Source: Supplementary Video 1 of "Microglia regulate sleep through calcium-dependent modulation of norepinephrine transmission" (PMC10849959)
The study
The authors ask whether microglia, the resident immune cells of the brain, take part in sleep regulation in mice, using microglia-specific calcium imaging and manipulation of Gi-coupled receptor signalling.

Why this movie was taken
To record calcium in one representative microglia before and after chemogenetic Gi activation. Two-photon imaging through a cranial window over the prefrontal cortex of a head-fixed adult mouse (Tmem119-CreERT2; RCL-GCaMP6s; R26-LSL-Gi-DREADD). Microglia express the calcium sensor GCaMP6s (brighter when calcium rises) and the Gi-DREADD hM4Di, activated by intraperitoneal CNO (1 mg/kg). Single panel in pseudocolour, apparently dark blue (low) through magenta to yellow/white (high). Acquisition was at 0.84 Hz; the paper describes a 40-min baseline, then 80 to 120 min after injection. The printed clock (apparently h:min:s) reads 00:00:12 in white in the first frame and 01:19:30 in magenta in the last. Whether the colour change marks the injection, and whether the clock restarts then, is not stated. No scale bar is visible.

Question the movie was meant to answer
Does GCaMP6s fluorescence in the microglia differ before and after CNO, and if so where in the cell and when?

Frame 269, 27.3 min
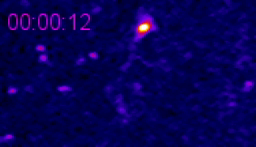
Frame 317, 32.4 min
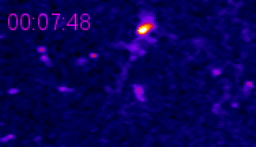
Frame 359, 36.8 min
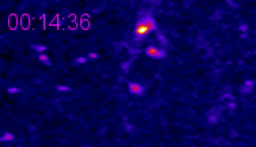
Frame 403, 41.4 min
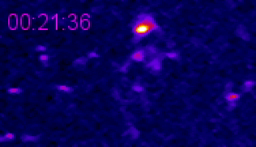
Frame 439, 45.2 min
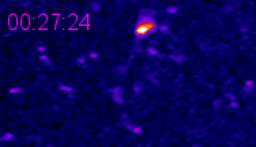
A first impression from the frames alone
Long post-CNO rise in process GCaMP6s signal, exceeding every baseline frame. Seen: from about 4 min on the restarted clock, process patches and bulbs light more of the arbor than any baseline frame and stay high to about 23 min, while the isolated puncta keep their places. Some bulbs become nearly twice as bright as the brightest baseline swelling. Established: a Gi-coupled receptor can free Gβγ, which can drive PLCβ and IP3 calcium release. Inference: Gi signalling may raise microglial process calcium, which is unlike the inhibition that Gi-DREADD produces in neurons. Thicker processes, the handling of injection and the trough just before CNO could all contribute.

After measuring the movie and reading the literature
One microglial cell brightens after CNO, as reported
In the one cell filmed, branches beside the cell body brightened for about 20 minutes after a drug that switches on an engineered inhibitory-type receptor; the paper reports this as a calcium rise across many cells, but in this movie branch movement could also contribute.

One movie, one main cell and one injection can be counted here, and there is no filler, z-stack or control movie. Calcium therefore cannot be separated from process movement in this recording, and CNO cannot be shown to be the cause from it alone.

What is seen: after the 'After CNO' card, patches and bulbs beside the soma become brighter and cover more area than in baseline. With the colours inverted to intensity, bright arbor area averaged 140 px from 4 to 23 min, against 23 and 3 px in the two baseline halves; 90% of 60 kept frames beat all 125 baseline frames. The largest other window of equal length reached 55 px. Build-up is graded and the burst falls just after 23 min. Puncta dim, background is nearly flat and an empty region stays empty, so gain is not the cause.

Several measurements narrow the claim. The long curved branch never exceeds its baseline. Processes to the right do not rise (0 of 60 frames). The mean over the whole arbor exceeds baseline in only 37% of frames. 'Nearly twice' holds for a single frame.

The best explanation is the paper's: microglial Gi activation raises calcium, mainly in processes. The text cites this video for it. Figure 2 plots 47 CNO and 40 saline cells; Extended Data Figure 3 shows no effect without the receptor, and an effect within NREM and wake; Figure 3 shows that buffering IP3 removes it. Three tests the reader proposed are thus already published. The G-beta-gamma step remains untested.

The main rival is movement or thickening. Fluorescence inside the baseline-defined arbor does not rise, and masks from successive windows overlap less after CNO. Most bright pixels lie off the baseline arbor with a tight mask, though not with a loose one. Tiles also change between baseline halves without any drug, so remodelling specific to CNO is not established. The brightest 900 px rise from 11-15 to 23, which fits calcium or thicker processes. Gross defocus is unlikely because puncta widths show no consistent change, but the soma shifts about 2.5 px. The paper's GFP control concerns REM sleep, not CNO, and its methods describe no filler.

I put calcium as the main cause of this burst at 60%, and the population effect at 90%. The nearest other paper opened, PMC7402678, already links microglial process calcium to outgrowth after neuronal Gi-DREADD. What remains is an untested remark on one cell, so interest is low.

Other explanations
1. Remodelling, thickening or entry into the focal plane, with little calcium change (about 30%). Seen: bright pixels mostly off the baseline arbor (87 and 114 px off against 23 and 47 on or near, at 4-12 and 12-23 min; this balance depends on the mask: with a looser mask it is 48 and 44 off against 61 and 117). Window-to-window mask overlap falls from 0.68-0.77 to 0.52-0.56, and to 0.41 afterwards. Against: patches exceed any baseline swelling; p130PH removes the population effect, although it could also block calcium-dependent movement. Deciding test (filler, z-stack) cannot be run.

2. Injection handling or arousal (about 5%). For: onset within minutes, and a pause of unstated length at the card. Against: saline has no effect in Fig. 2c. No saline movie to test.

3. Off-target CNO (about 2%). Against: Extended Data Fig. 3e,f.

4. Sleep state or the dim late baseline (about 3%). For: 3 px in late baseline against 23 px early. Against: the rise beats early baseline too; the paper finds it within states. No EEG comes with this movie.

5. Display or gain artefact (below 1%). Against: a check.

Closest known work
- PMC10849959 (source; passages and figures opened): nearest. Same movie, same result, with population controls. Nothing of the calcium finding is left as new; what it does not describe, in what I read, is where bright patches lie relative to the baseline arbor, and the ~20-min course in this cell.
- PMC7402678 (passages opened): nearest for that remainder. Microglial process calcium rises with extension or outgrowth after neuronal hM4Di plus CNO, or isoflurane. Differs because the receptor is in neurons.
- PMC5553643 (passages opened): P2Y12/13-PLC-IP3-calcium in BV-2 cells. Same pathway; cell line, mechanical stimulus.
- PMC8451082 (passages opened): Gi-DREADD in hippocampal astrocytes gave no consistent calcium increase; literature mixed. Different cell type.
- PMC7318895 (not opened; abstract opening only): Gi-DREADD in CX3CR1+ microglia for pain; no calcium imaging mentioned in the part shown.

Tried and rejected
- Gain, background or bleaching as cause: puncta dim while patches brighten.
- Lateral drift or gross defocus: puncta hold position and show no consistent width change.
- Rise along the long branch: none.
- Field-wide rise: none in the right-hand processes.
- Rise in fixed baseline ROIs: none, but masks favour the window that defines them, so this is not proof against calcium.
- Tile counts as evidence for remodelling: not used, because the baseline halves differ as much.
- Title-card frames were excluded from all windows; the f265 row in a check is not data.
- Searches for other in vivo microglial Gi-DREADD calcium papers returned only the source and neuronal-DREADD work.

